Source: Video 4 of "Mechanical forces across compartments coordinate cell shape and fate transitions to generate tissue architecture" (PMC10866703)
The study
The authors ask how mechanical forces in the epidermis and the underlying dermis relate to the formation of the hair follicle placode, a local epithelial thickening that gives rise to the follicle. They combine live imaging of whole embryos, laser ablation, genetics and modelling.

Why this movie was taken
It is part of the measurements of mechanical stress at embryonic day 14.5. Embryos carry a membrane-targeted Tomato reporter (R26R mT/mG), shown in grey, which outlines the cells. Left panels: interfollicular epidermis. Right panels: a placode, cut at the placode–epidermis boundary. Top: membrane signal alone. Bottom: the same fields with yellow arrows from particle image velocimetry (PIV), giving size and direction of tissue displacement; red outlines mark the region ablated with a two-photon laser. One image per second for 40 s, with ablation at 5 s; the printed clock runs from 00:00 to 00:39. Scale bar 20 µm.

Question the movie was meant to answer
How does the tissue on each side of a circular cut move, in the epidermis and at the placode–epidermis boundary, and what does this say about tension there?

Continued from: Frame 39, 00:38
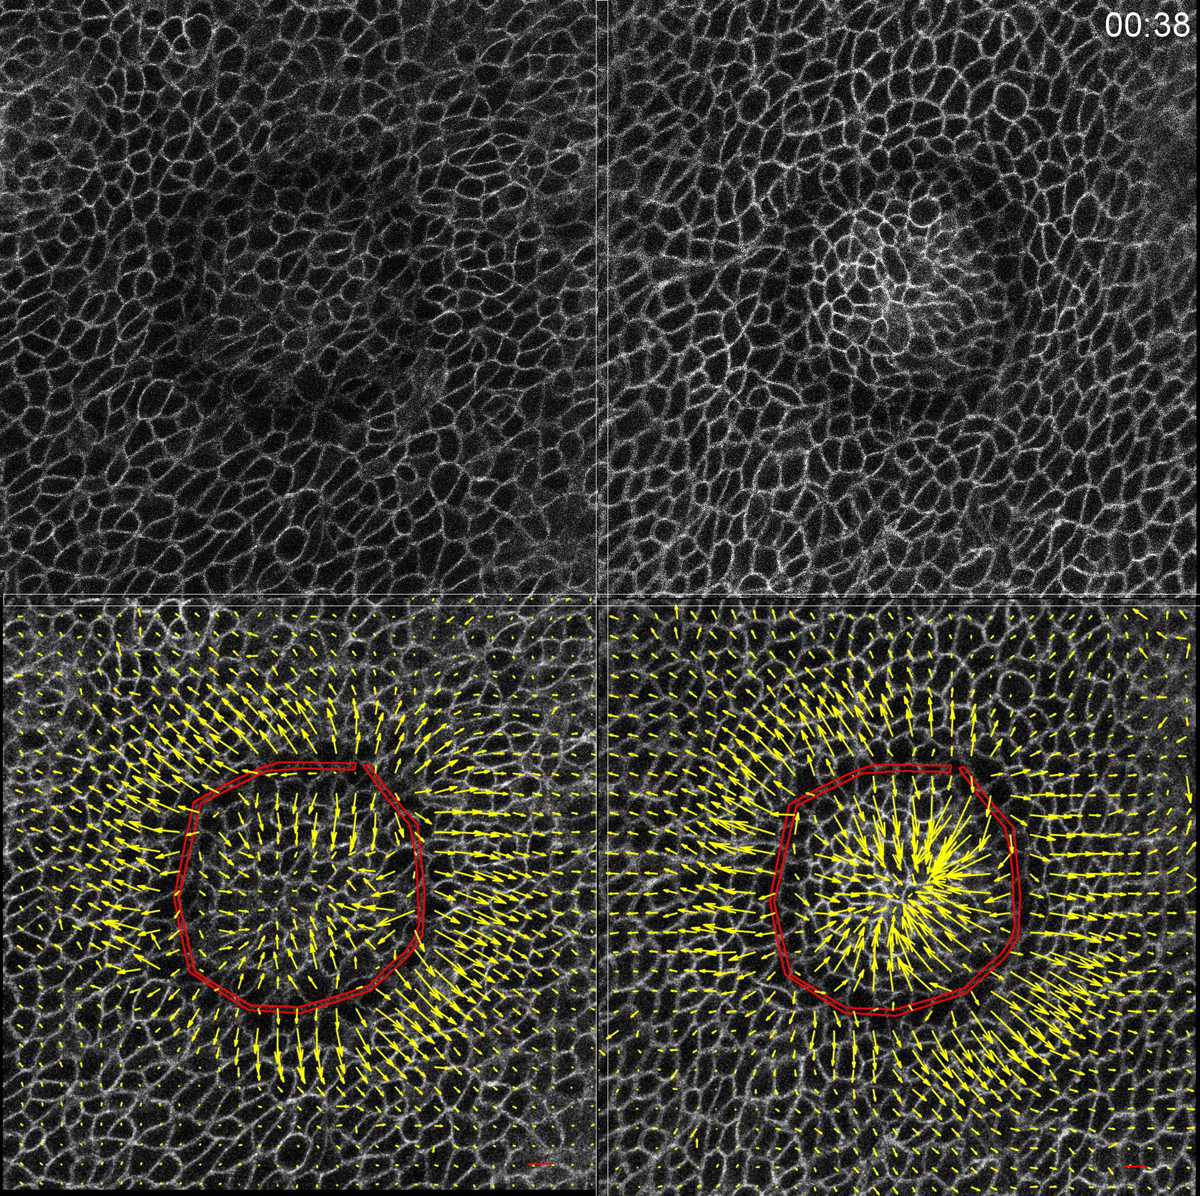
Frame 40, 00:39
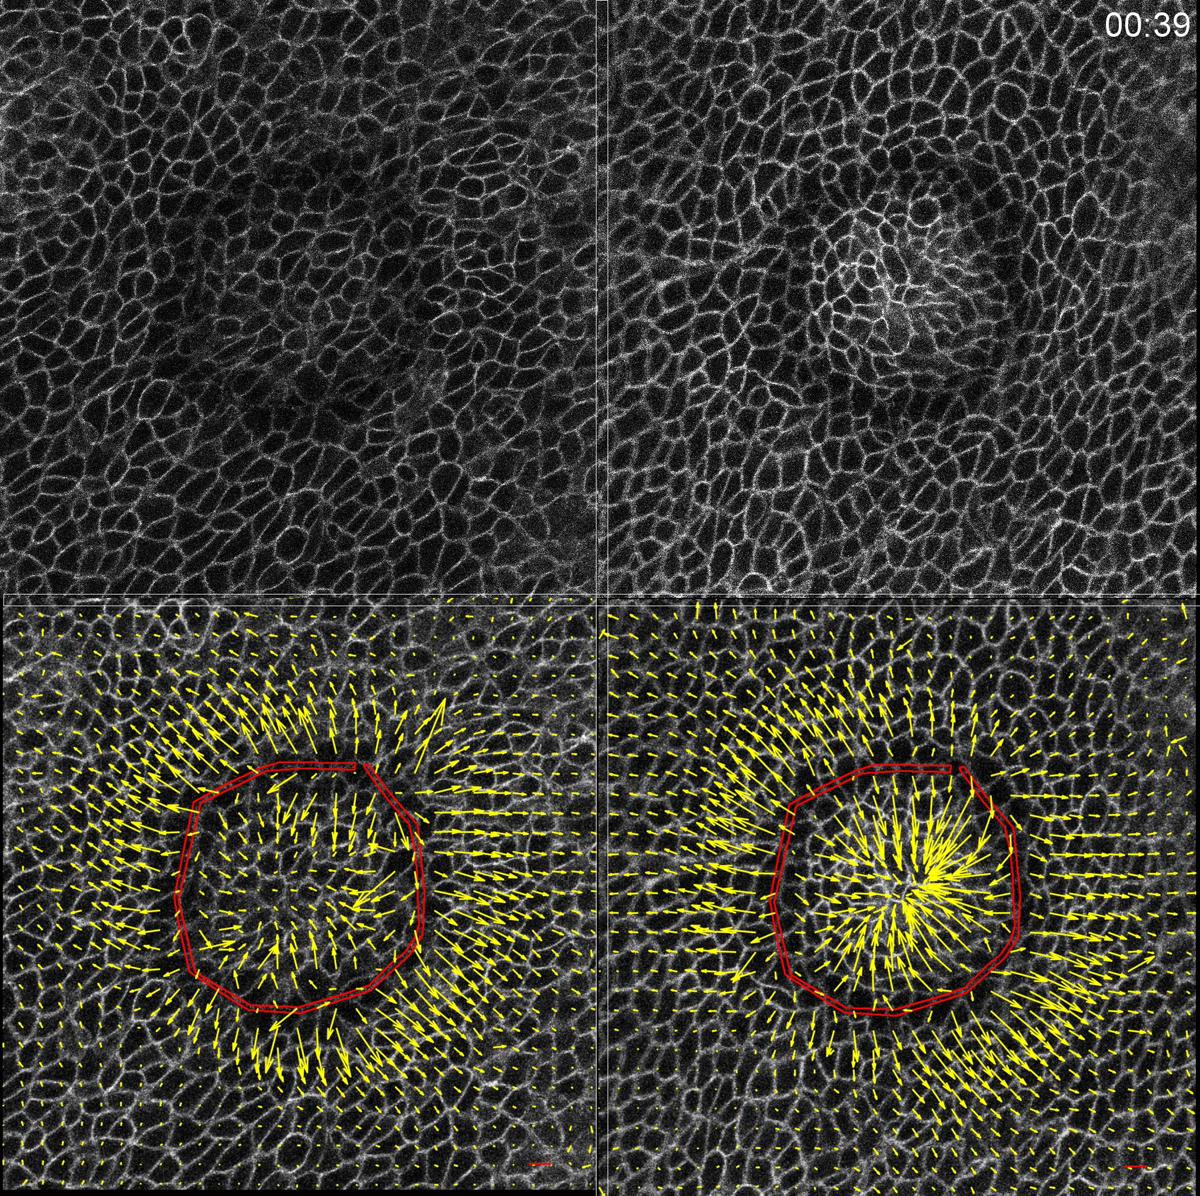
Neither tissue visibly changed its mechanical state in this last second. Epidermal and placode cells keep their neighbours, and both stay retracted 34 s after the cut, without closing the ring. A few longer, misaligned arrows appear beside the dimmed epidermal ring, where bleaching has left little membrane-Tomato signal to track; they are probably mistracked, because nearby cells have not jumped.

The placode's slower side also shows consistently inward displacements, about half those opposite, while the epidermis beside it retracts outward. The placode was therefore under tension around most of its boundary, with unequal relaxation rather than one side staying put.

The lasting separation shows that tissue on both sides had been held stretched across the cut, and the placode shortened most once freed. One example of each tissue cannot separate contractility from softness or anchorage; reducing myosin activity or basal adhesion before cutting would help test that.

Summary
The embryonic epidermis is a junction-coupled sheet attached to a basement membrane, and the placode is a compact, thickened cell group within it. Before the cut (00:00–00:04) both tissues were in balance, apart from a slow uniform drift of the placode field. Cutting the ring at 00:05 broke that continuity, and by 00:06 cells on both sides were separating.

By 00:11 the epidermal patch was drawn inward mainly near its rim, while placode cells were converging deep into the group. Surrounding epidermis retracted outward around both cuts. Cells kept their neighbours, so this was deformation rather than rearrangement, probably elastic recoil slowed by drag and basal attachment.

Recoil started at about 0.08 µm/s outside both cuts and slowed steadily. About half the outward displacement came by 00:13–00:15 and more than four-fifths by 00:28, with slow creep to 00:39. Neither ring closed within 34 s, so contractile repair was not yet detectable.

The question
The movie answers the movement part clearly: in both tissues, cells inside the cut move inward and cells outside move outward (00:05–00:39, against the quiet 00:00–00:04 baseline). Tissue on both sides was therefore under tension across the cut, including at the placode–epidermis boundary.

It answers the comparison only partly. Outward recoil is nearly the same around both cuts, in early speed and in final distance (about 0.9 µm), so tension at the boundary is probably close to that in the epidermis if drag is similar; initial recoil speed is the usual readout of tension (PMC10366990). Placode rim cells converge further (about 1.2 against 0.7 µm). Similar tension with larger shortening points first to a softer or less anchored placode, though contractility is not excluded. In Supplementary Movie 5 of the same study, small cuts within a placode give much weaker early outward recoil than cuts in epidermis, which also argues against simply higher tension throughout the placode. These are single examples, and repeated cuts would be needed.

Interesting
First, the epidermis around the placode retracts about twice as far on two opposite flanks as between them, across the long axis of the surrounding cells (00:18–00:39). The epidermal field shows the same tendency more weakly, about 1.3-fold. Tension or stiffness may be anisotropic, and elongation may not mark the main tension direction. I am fairly confident of the pattern around the placode, less of it in the epidermis or of the cause. Straight cuts at several angles, mapped to body axes, would test it.

Second, the placode converges on an off-centre point, with one flank moving about twice as far as the other even after field drift is removed. Cells on the fast flank already looked elongated toward the centre before the cut. This could reflect early polarity in contractility or anchorage, or simply tilt or uneven cutting; confidence in the cause is low. Repeated cuts in oriented embryos, with myosin and planar polarity markers and 3D imaging, would distinguish these.

Third, the placode shrinks almost evenly across its width (roughly 3.5–4.5%), whereas the epidermal patch shrinks mainly near its rim. Placode cells may be less tightly held from below or more strongly coupled sideways. I am moderately confident of the difference, from one example each. Mapping displacement against distance from the cut in many embryos, with integrin or basement-membrane perturbation, would test it.

